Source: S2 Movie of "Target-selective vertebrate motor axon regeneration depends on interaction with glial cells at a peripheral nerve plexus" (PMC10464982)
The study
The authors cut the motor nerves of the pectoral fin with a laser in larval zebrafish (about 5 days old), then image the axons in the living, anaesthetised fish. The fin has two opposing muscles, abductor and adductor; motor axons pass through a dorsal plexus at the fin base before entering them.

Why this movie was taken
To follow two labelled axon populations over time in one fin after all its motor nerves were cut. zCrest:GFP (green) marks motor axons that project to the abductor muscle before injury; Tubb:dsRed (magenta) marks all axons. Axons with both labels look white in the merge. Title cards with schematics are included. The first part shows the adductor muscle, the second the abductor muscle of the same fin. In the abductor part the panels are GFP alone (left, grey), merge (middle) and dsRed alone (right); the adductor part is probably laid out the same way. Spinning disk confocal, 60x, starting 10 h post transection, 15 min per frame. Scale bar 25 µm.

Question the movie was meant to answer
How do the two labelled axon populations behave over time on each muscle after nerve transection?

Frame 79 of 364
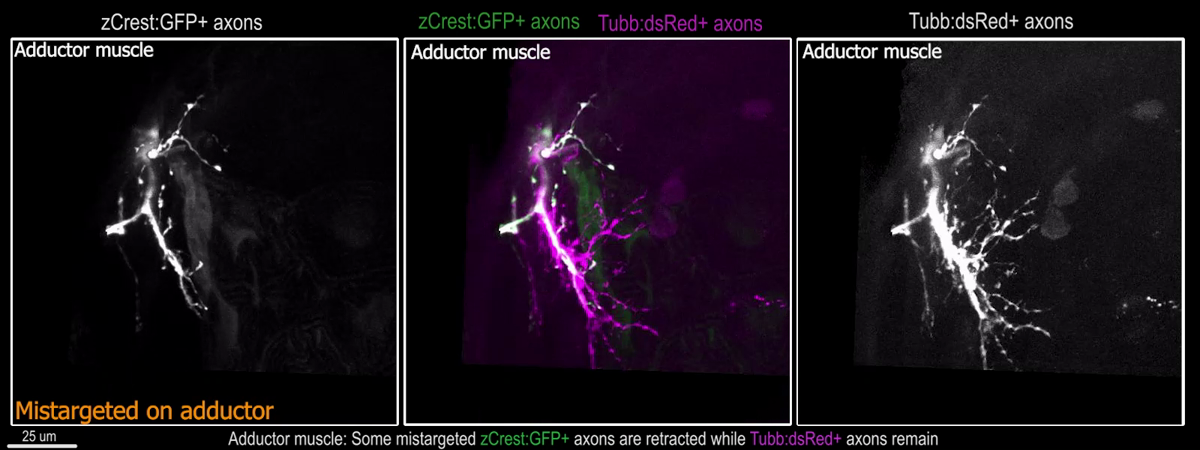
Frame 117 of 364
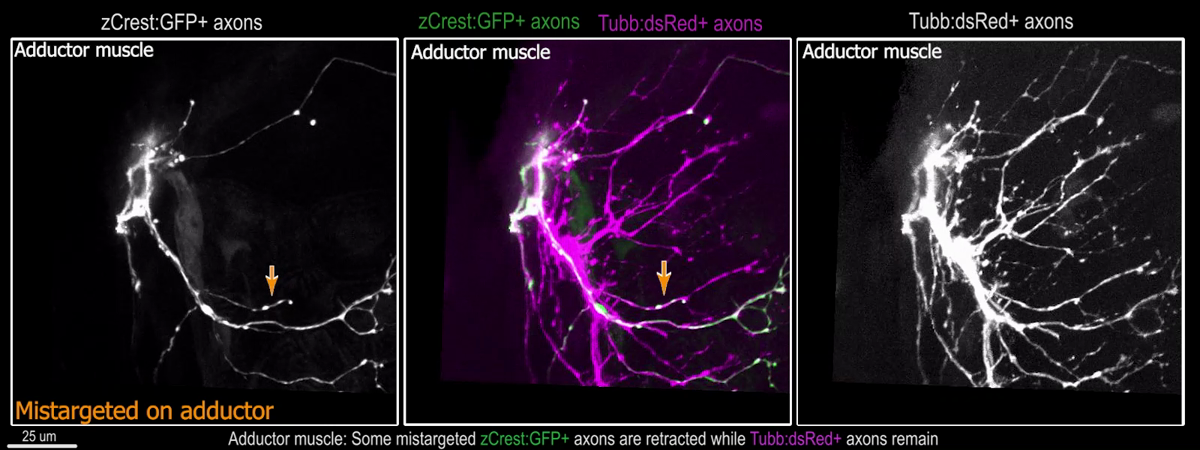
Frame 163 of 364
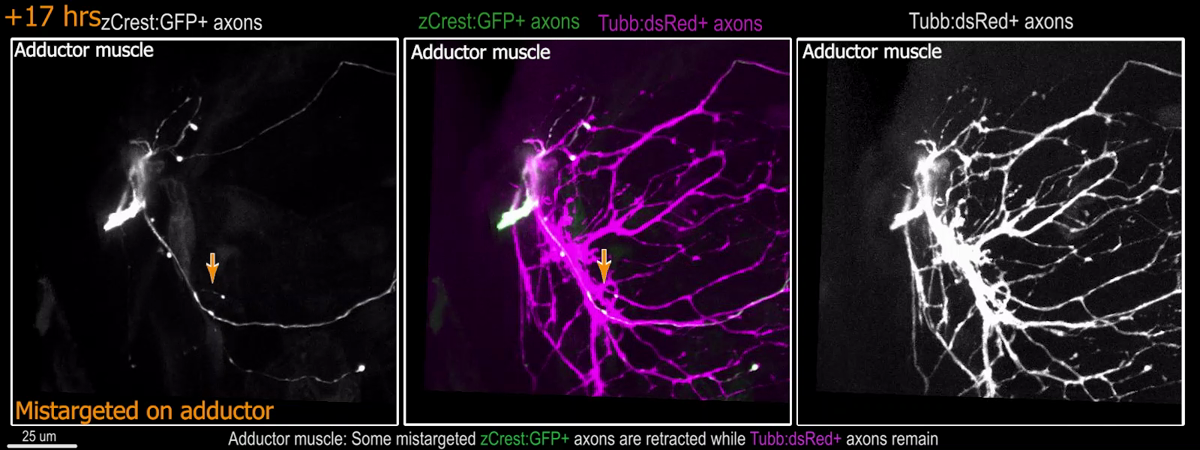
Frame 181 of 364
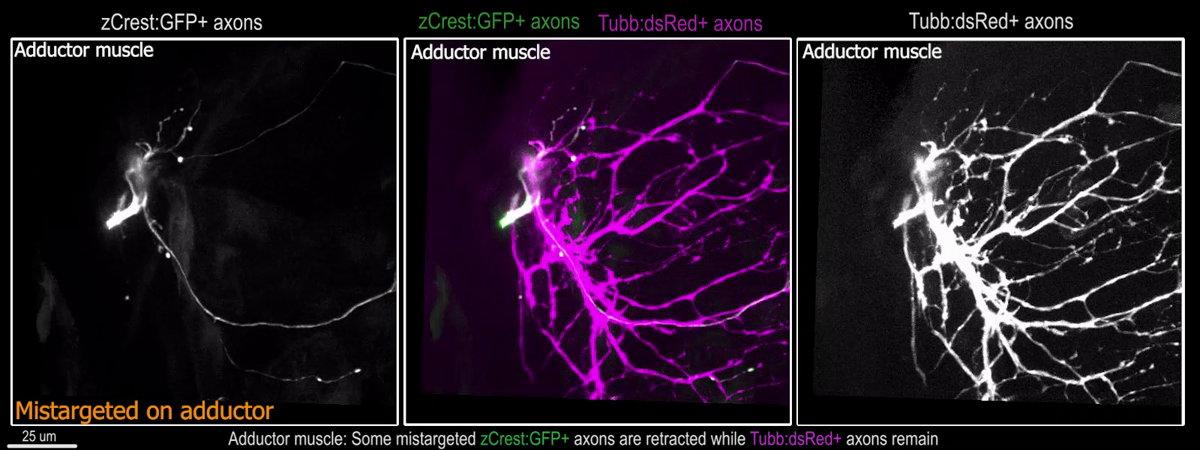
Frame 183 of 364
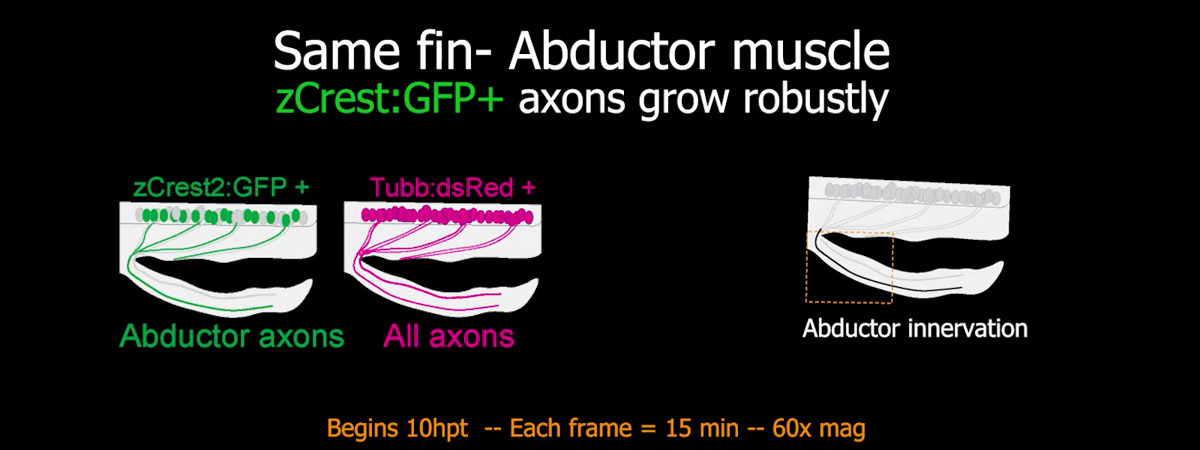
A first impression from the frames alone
GFP drains from the adductor trunk while the neighbouring spur stays bright. Seen: the trunk is strongly double-labelled at frames 63-94, but by frames 145-181 its GFP is a thin faint thread while its dsRed is thick. Over the same frames the abductor-directed spur in the same field remains strongly GFP-positive, and GFP on the abductor of the same fin stays bright. Uniform bleaching is therefore a poor explanation, although the spur may be saturated and hide some loss. Inference: either several GFP-positive axons withdrew unseen inside the bundle, making correction much larger than the arrowed branch, or surviving mistargeted axons thin and receive less GFP. A more speculative option is that the wrong muscle lowers zCrest reporter expression, which would mimic retraction in the GFP channel.

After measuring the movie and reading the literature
A nerve strand seems to withdraw inside its bundle
In one regenerating zebrafish fin, a bright swelling moved back along the nerve bundle on the wrong muscle and the misdirected-axon signal dropped by about half behind it, which suggests, in this single event, that axons can withdraw inside a bundle that still looks present.

First, the limits: this is one trunk in one fin with one moving-bulb event. The tests that would settle it (single-axon label, raw unsaturated stacks, a second two-colour fin) cannot be run here, and the dsRed measurement of the trunk was too noisy and display-limited to help.

After all motor nerves to a larval zebrafish fin are cut, some axons that belong on the abductor muscle regrow onto the adductor. The first reader noticed that the adductor trunk loses its GFP while a nearby spur stays bright.

The loss in the trunk is real: 858 in frames 119-125, 467 in 133-141 and 298 at the end, with early saturation only able to hide part of it. About 61% of the whole fall comes in that one interval. A bright swelling that had sat at the fork of the long shaft moves about 21 µm towards the plexus in three 15-min intervals. At 6 of 14 positions, all in the distal and middle trunk, GFP drops in order behind it, to 0.40-0.58. The other 8 do not show the ordered step, some because a second, static swelling lies beside the trunk. This fits an axon end withdrawing inside the bundle. That identity, the number of axons and the cause are inferred. The arrowed branch is not the source: its own bulb is still out on the muscle later.

The comparison with the spur fails. The spur is a stub left by masking, appears and disappears, and is saturated. When stable it falls 20%, like a non-axonal stripe, 19%. So some late decline is shared, but it cannot make the step, because the stripe holds while the trunk halves. Reporter switch-off is disfavoured but not excluded: a thin upper axon is similar at frame 125 and at the end, yet it fell earlier and again after frame 145. Thinning may add to the later fall in the lower shaft.

In the S4 control fin the adductor fascicle shortens to bulb-tipped stubs by eye, but its summed signal falls and partly rebounds to above its start, and it has no all-axon channel.

The paper already reports selective retraction in 15/15 fins and measures 37.8% of fascicle length lost. Its Fig 3I follows only the arrowed branch. What I did not find there is withdrawal inside a trunk that remains visible. If it proves general, length-based scoring would underestimate correction.

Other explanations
1. Thinning of surviving axons or less GFP supplied (about 12% as main cause; plausible contributor). For: the middle shaft falls 395 to 237 after frame 133 with no bulb seen, more than the shared 20%. Against: does not predict a moving bulb with an ordered drop.
2. Masking, focus or display change (about 7%). For: jumps at frames 79 and 117 and a changing mask at the spur. Against: the main trunk drop is at frames 121-129, and the adjacent stripe does not change with it.
3. Bleaching or global decline (about 6% as main cause; likely for the last 20%). For: spur and stripe fall 19-20% late. Against: the stripe is about 50 from 115 to 151 while the trunk halves.
4. Reporter switched off by the wrong muscle (about 5%). Against: the ordered step, and the thin upper shaft is 64 at frame 125 and 45-61 at the end. That control is imperfect: it fell from 204 to 64 over frames 103-125 (its traced path also fits poorly then) and from about 86 at 145 to about 56 at 181, so a partial reporter decline is not excluded. Somata are not in the movie.

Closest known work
PMC10464982 (opened, source; nearest): same phenomenon, selective retraction of mistargeted axons. What is left as new: in 1 fin, a bulb moving inside a trunk that stays visible, with GFP falling behind it; the paper scores fascicles as present or absent by length.
PMC3383738 (opened): in developing mouse muscle, losing axons withdraw as bulb-tipped branches that shed cytoplasm. Same: bulb-tipped withdrawal. Differs: development, single junctions, not regeneration onto a wrong muscle.
PMC12848573 (opened): regenerating zebrafish lateral line axons; passages found do not describe retraction of misrouted motor axons.
PMC6234026 (abstract opening only): asynchronous dismantling of motor-unit branches in ALS mice.
The source cites pruning of skin-directed motor collaterals in rat femoral nerve as precedent; not opened.

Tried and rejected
Spur as a brightness control: rejected, masked and saturated. Abductor GFP as a bleaching control: rejected, saturated and still growing. Trunk dsRed as a companion measure: inconclusive, noisy and display-limited. Uniform bleaching as main cause: rejected, the stripe holds while the trunk halves. Reporter switch-off: disfavoured, not excluded. S4 as a quantitative repeat: mixed, adductor signal rebounds. A sum of daughter-branch against trunk signal was not completed, so no axon number is claimed. Figure intensities not compared, contrast set per image.

